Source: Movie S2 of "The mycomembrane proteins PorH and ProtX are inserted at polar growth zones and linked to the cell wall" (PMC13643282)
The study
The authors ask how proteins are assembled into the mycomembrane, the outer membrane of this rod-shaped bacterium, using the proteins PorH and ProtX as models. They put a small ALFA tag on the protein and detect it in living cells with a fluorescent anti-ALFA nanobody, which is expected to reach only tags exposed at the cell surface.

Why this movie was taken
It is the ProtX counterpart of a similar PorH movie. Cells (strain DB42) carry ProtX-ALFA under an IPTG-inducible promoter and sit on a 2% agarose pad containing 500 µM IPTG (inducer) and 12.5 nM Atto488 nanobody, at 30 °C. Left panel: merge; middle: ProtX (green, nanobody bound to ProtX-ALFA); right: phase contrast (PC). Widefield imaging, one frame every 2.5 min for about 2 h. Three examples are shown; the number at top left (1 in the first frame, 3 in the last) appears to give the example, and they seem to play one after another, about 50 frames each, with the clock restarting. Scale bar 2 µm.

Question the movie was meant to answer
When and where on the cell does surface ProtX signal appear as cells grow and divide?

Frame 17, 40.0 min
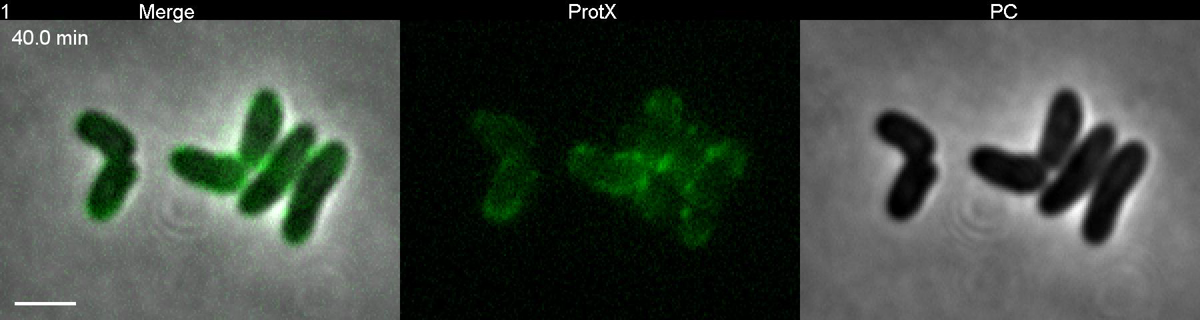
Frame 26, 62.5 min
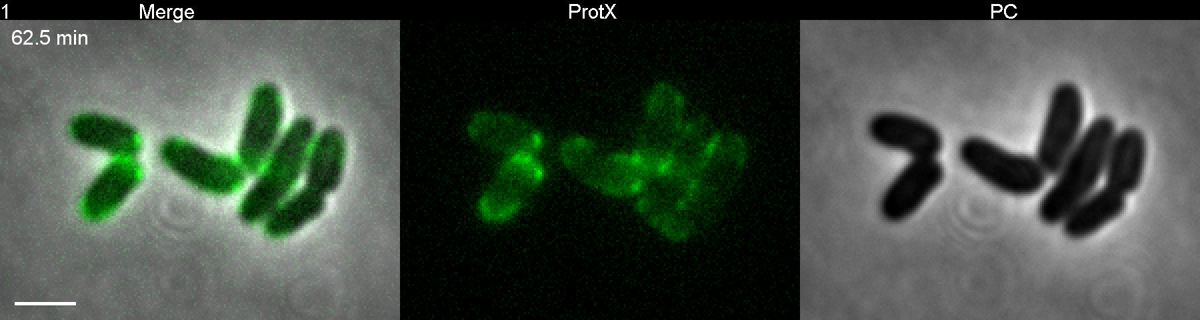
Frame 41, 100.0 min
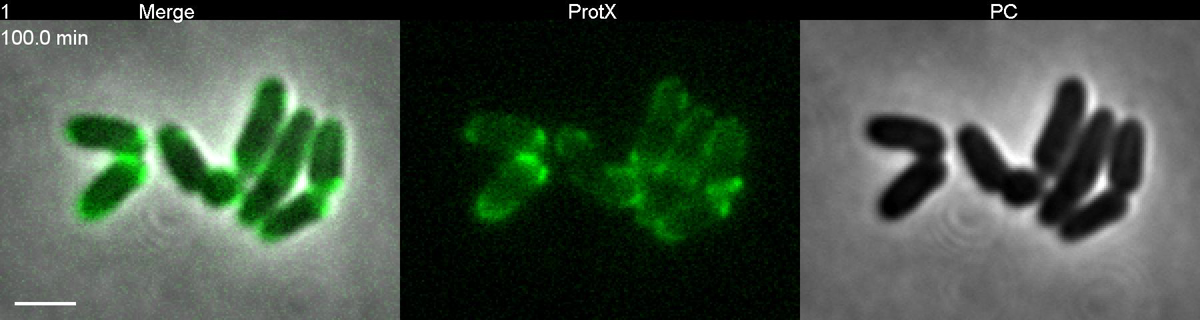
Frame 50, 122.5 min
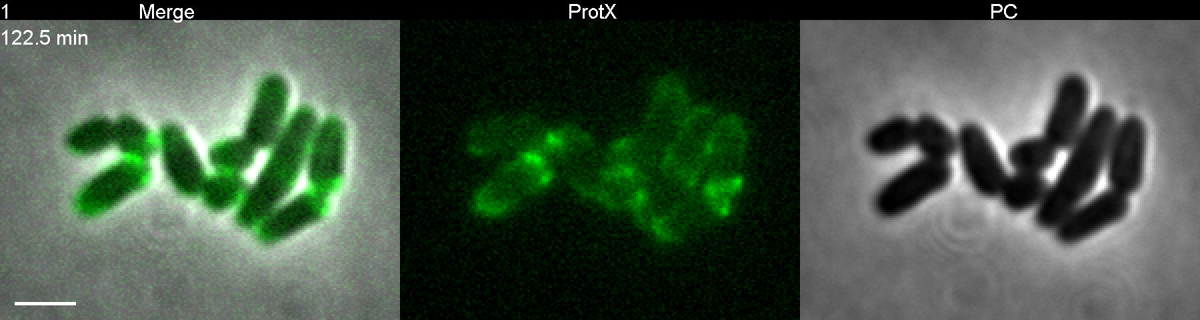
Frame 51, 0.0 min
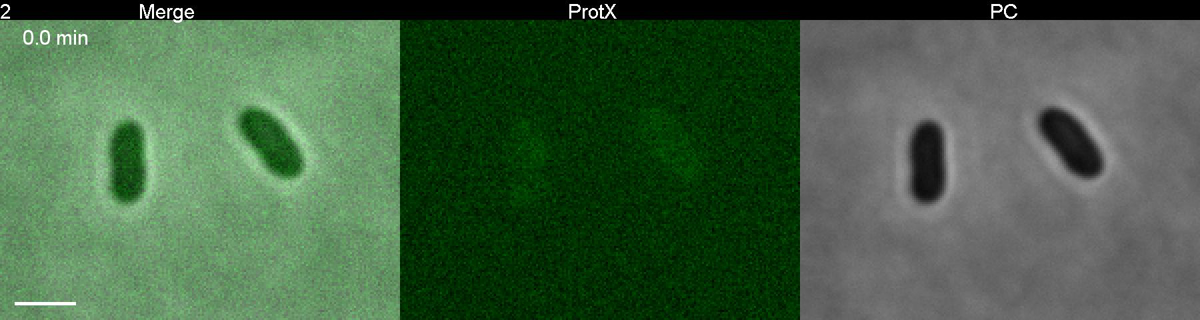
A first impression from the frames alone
ProtX is displayed at new poles only about 5-10 min after V-snapping, with no midcell band beforehand. Seen: five snaps (37.5-40 and 60-62.5 min in example 1, 40-42.5 and 60-62.5 min in example 2, 25-27.5 min in example 3) show no bright midcell band before the bend and a dark junction just after it. Signal then starts about 5-10 min later and rises for 15-40 min. Known: septal envelope, including mycomembrane, is assembled before the snap. Inference: new poles may receive a separate wave of ProtX after separation. Nanobody excluded from the septum and then slow to bind at 12.5 nM could give the same lag.

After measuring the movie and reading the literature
New-pole ProtX label rises soon after cells snap
When these rod-shaped bacteria snap apart, a surface protein label with no bright band at the division site beforehand starts rising on the new ends, in the clearest cases by the next image 2.5 minutes later, so a general 5-10 minute delay is not supported.

The decisive tests of cause (changing nanobody dose, blocking tags before the snap, imaging total ProtX) cannot be run on these files, so this report settles timing only in part and mechanism not at all.

Corynebacterium glutamicum builds a septum inside the cell, then splits abruptly into a V. The first reader proposed that ProtX reaches the exposed poles only 5-10 min later, perhaps as a separate wave.

The five snaps are real, and none of the five has a bright ProtX band beforehand (junction/rest ratio 0.64-1.03). In three of five the junction dims in the first snapped frame as a gap opens.

The general lag does not hold. From the snap frame, signal is higher one frame (2.5 min) later in 5 of 5, at every ROI size and position tried, and the early rise extrapolates to within about a minute of the snap frame. Four-frame rises beat every sham region on the same cells in 5 of 5. The first step is less secure: it barely beats shams in D and E, and in A, B and E it partly refills the opening dip. Judged against the pre-snap level, onset is within 2.5 min in C and D, within 5 min in A and B, and up to 10 min in E. One event in five could therefore still fit the reader's lag. Six extra, crowded snaps gave three next-frame rises, one by 5 min and two with none. The junction becomes 1.2 times brighter than the rest of the cell after 2.5-7.5 min, probably what the eye read as a lag. The climb then lasts 15-40 min.

In the PorH movie, three of three measured snaps brighten at the snap frame or the next, though two were creeping up beforehand. Another PorH cell carries midcell signal about an hour before bending; partial separation without bending cannot be excluded.

The simplest account is access: the snap opens the septum to the nanobody. Whether ProtX was already there, or is inserted from then on, is untested. PorH rise times (5-25 min) were too variable to separate these, and I found no nanobody association rate.

The authors already report this. They cite this movie for new-pole ProtX after V-snapping, say incorporation begins 'immediately following V-snapping', and warn that the timing may be a detection limit (preprint). Figs. S4 and S8 contain no snap-aligned trace. The S-layer paper reports new poles bare at the snap and labelled later. What is left is a snap-aligned trace that mostly supports the authors. Interest is low.

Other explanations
(1) A separate ProtX wave delivered 5-10 min after the snap. For: E (threshold crossed at 10 min) and the gentle start in A and B once the dip is discounted. Against: C and D are above their pre-snap level at 2.5 min, A and B by 5 min. About 10%. 
(2) ProtX pre-placed in the septum, the climb being nanobody binding. For: immediate onset, saturating shape, access limit stated by the authors. Against: weak only; PorH half-times under the same stated dye concentration range from 5 to 25 min by event and ROI, so one common binding time fits poorly, but local nanobody supply and bleaching are uncontrolled. About 40% as main cause of the slope. 
(3) Insertion starts at the snap and continues. For: 15-40 min climb at a new growing pole. Against: nothing here separates it from (2). About 45% as main cause of the slope. 
(4) Measurement artefact. For: opening of the junction changes ROI geometry, and the first step is marginal against shams in D and E. Against: four-frame rises exceed every sham ROI in 5 of 5. About 5% for the rise itself; the apparent 5-10 min lag is probably (about 75%) a visibility threshold plus the dark gap.

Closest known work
Nearest: PMC13643282 (source, opened) and its preprint PMC12632848 (passages opened): same proteins, same event, 'immediately following V-snapping', same detection caveat. Left as new: only a snap-aligned intensity trace, which supports 'immediately' in most events. 
PMC12337289 (passages opened): C. glutamicum PS2 S-layer; division plane and new poles unlabelled during and shortly after V-snap, labelled on full separation. Different protein and SpyCatcher label. 
PMC6764986 (passages opened): NbALFA affinity about 26 pM; no association rate found. 
PMC6693346 (Zhou 2019): not in the open collection; known only through citing papers.

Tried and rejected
Dead-time tests: exponential-plus-delay fits (delays -0.1 to 2.1 min), back-extrapolation, 27 ROI variants: no dead time when measured from the snap-frame level. Measured from the pre-snap level the answer weakens (A, B 5 min; E 10 min), so the claim was narrowed. Sham ROIs and six extra snaps: shams support the rise; two extra snaps (F, I) show none. PorH rise times to separate binding from insertion: too variable to decide. NbALFA association rate: not found. Movie S6: too sparse.

